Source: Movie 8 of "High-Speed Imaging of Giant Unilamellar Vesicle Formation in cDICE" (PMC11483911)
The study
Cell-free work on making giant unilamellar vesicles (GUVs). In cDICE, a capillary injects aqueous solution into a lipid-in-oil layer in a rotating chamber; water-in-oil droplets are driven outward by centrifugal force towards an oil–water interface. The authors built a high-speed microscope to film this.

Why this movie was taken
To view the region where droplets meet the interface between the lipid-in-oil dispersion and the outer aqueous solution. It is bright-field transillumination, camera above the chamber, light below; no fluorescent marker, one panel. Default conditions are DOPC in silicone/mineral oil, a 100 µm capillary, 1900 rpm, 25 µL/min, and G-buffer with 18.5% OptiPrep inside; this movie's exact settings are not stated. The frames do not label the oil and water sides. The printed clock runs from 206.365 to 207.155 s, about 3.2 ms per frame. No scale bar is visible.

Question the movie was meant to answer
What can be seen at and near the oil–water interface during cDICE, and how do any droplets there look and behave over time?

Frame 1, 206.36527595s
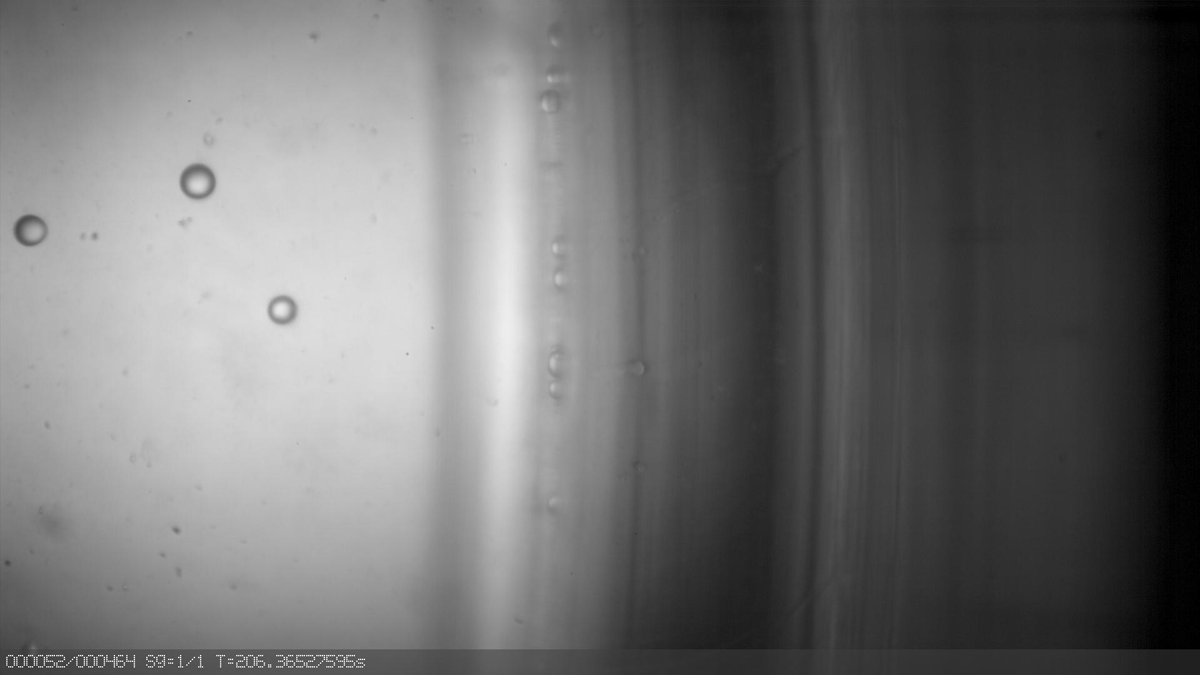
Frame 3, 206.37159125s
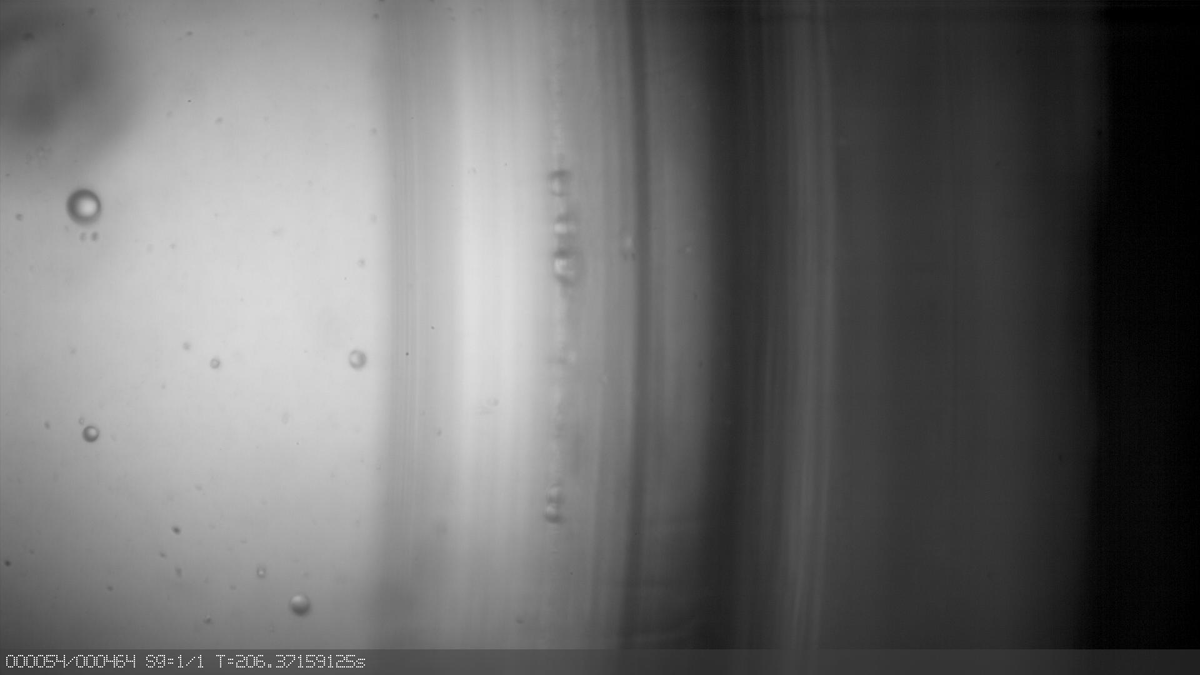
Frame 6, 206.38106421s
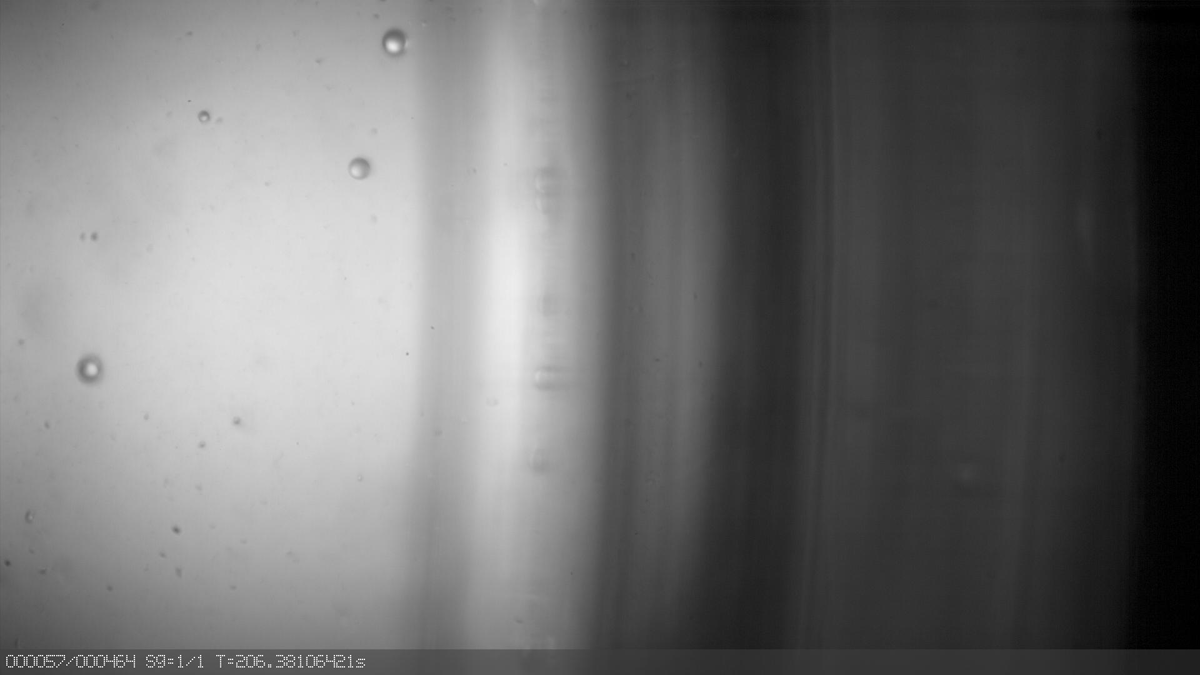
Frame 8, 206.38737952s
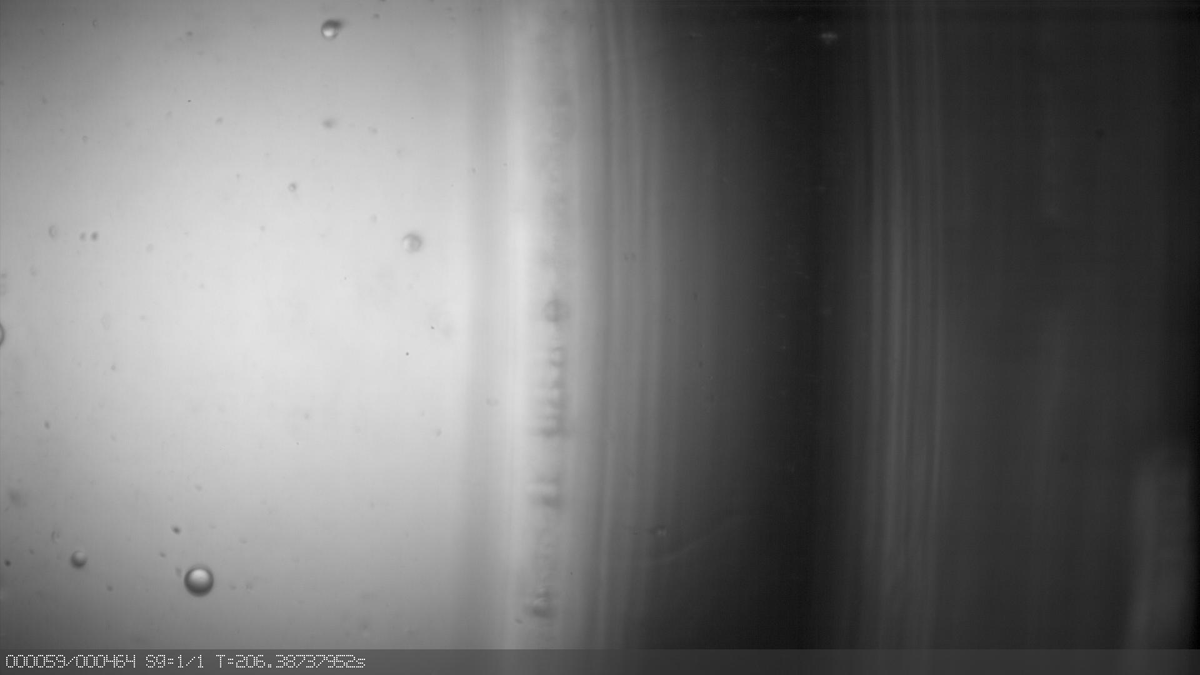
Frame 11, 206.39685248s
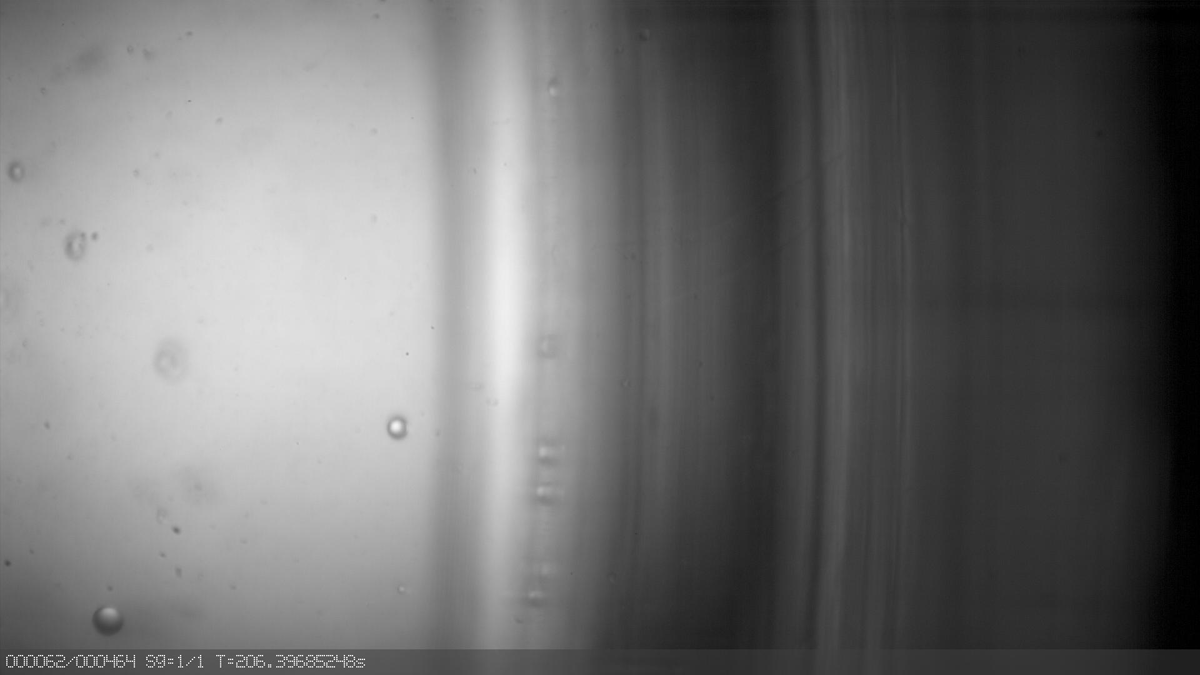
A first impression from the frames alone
Droplets wait at the interface for many turns, yet the row does not visibly thicken. Seen: part of the row pattern is recognisable seven turns (71 frames, about 0.22 s) later, free droplets keep drifting outward, and the row is still one body thick at frame 251. cDICE is often described as prompt crossing, so a long wait with no buildup suggests a slow step at the interface. Oil-film drainage or monolayer supply are candidates, balanced by an unseen loss through crossing, bursting or merging. The balance is inferred, because uneven loading around the chamber could hide modest accumulation.

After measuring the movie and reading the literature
Droplets stall at the interface; some leave later
In a spinning chamber used to make artificial cells, most water droplets seen at the oil–water boundary are still there 0.2 s later, the row does not visibly thicken, and at 10 of 33 places where a droplet disappeared an oil tail had newly appeared.

In cDICE, water droplets are flung through lipid-laden oil to an oil–water interface, where they should cross and become vesicles. The first reader saw a row of bodies that seemed to wait for many turns without the row thickening. I unrolled the curved interface and recovered the rotation from the row itself: one turn takes 32.0 ms, close to the nominal 1900 rpm.

The untested parts come first. No departure was filmed continuously, no second movie can repeat the measurement, and nothing here tests why droplets stall or let go.

The waiting is real. After seven turns (0.22 s), 77% of 448 row bodies re-match at their own place, against 18% by chance and 81% one turn apart. One cluster is followed by eye for about 0.70 s. Beyond 14 turns matching falls towards chance, and poor phase-locking late in the film prevents me from saying whether the bodies or only the alignment were lost. The row does not thicken (16–20 px), and counts are flat to slightly falling.

The reader proposed an unseen loss that balances arrivals. Turnover is visible: 51 of 448 bodies vanish and 75 of 433 are new over seven turns. Exact balance is not shown. At 10 of 33 unique lost sites a radial oil tail had newly appeared, against 14 of 196 sites that kept their body (p=0.0005; frame-clustered interval for the excess 0.03 to 0.41). So some stalled droplets probably leave as comets.

Several results weaken this. Twenty-one lost sites show no tail. Of 29 new tails, 14 lie at bodies that stayed. The paired before/after test ranges from p=0.0003 to 0.29 according to which repeat record is kept, and is p=0.13 at a stricter threshold. The one-turn comparison shows no clear rise. Tails fade in about 0.1–0.2 s, which may hide some exits, but that is inference. Newcomers may pass nearby or trigger release.

The source paper already reports stationary droplets crowding the interface, stalled transfer and comet tails (Fig. 5; text), so the headline is not new. What remains is the timed persistence with turnover and the partial link between stalled and comet-tailed droplets. If it holds, the published 83:17 snapshot is not simply the fate of arriving droplets. The tall interface seen edge-on could keep the row one body thick in any case. Dyed droplets filmed by a co-rotating camera over the full circumference would settle the sequence.

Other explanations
1. Fixed optical features or chamber marks: contradicted by individual bodies appearing and vanishing between matched views. Probability 0.02.

2. The interface is a tall wall seen edge-on, so droplets spread in depth as one sheet and the row stays one body thick even with no loss. Not excluded; it probably contributes. It does not explain losses or flat counts in the focal slice. Main reason for no thickening: 0.3.

3. Hidden slow accumulation in a 0.79 s film: gains exceed losses in matched pairs (17% against 11%), which speaks for it; counts per frame are flat to falling, which speaks against it. Probability 0.25.

4. Comets are newcomers passing straight through near stalled droplets. The 14 new tails at sites whose body stayed are what this predicts; the higher rate at lost sites (10/33 against 14/196) is not. Both routes may coexist. Newcomer-triggered release (newcomer and stalled body leaving together; frames 75 and 136) 0.25. Comets wholly unrelated to row losses 0.1.

5. False losses by misalignment or focus: these inflate the loss rate and dilute the tail association; they do not produce tails centred on lost sites (profile).

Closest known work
Nearest, opened: PMC11483911 (the source). Same stalled droplets and comets. Left as new: that most bodies persist over 7 turns while the row turns over with no visible thickening, and that 10 of 33 vanished bodies left a new tail at their place.
PMC12281611 (passages opened): modified cDICE with a size cutoff set by rotation time; the passages read have droplets reach the interface, zip and be released, with no dwell described.
PMC10144487 (opened by keyword): review of centrifuged emulsion transfer; matches were in the reference list only.
Abstracts only, not opened: PMC8296571 (lifetime of the thin film under a drop or bubble at an interface), PMC6512004 and PMC9785235 (solid particles dragging a filament or tail through a liquid boundary). Abkarian's original cDICE paper did not appear in the search. Classical work on spheres crossing interfaces is a lead from memory.

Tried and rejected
Peak-position matching failed its own control (23% corrected match after one turn); replaced by image patches. A joint spline fit of rotation gave no output; replaced by ridge tracking. Dark-bar shadows were unusable as a chamber reference. The one-turn tail test was null, with only 11–30 losses, many of them probably detection errors. Lost bodies had slightly lower contrast than persisting ones (4.1 against 4.9 filtered; 4.6 against 4.9 unfiltered); not claimed, but fainter bodies are easier to lose falsely. Comet speed from radial-shift correlation was too weak to use, and at 7 turns its peak was at zero shift, so part of the texture beyond the row is stationary relative to the row. My earlier statement that tail exit may explain half or more of losses, and that far more than one in six droplets may pass, is withdrawn as untested.

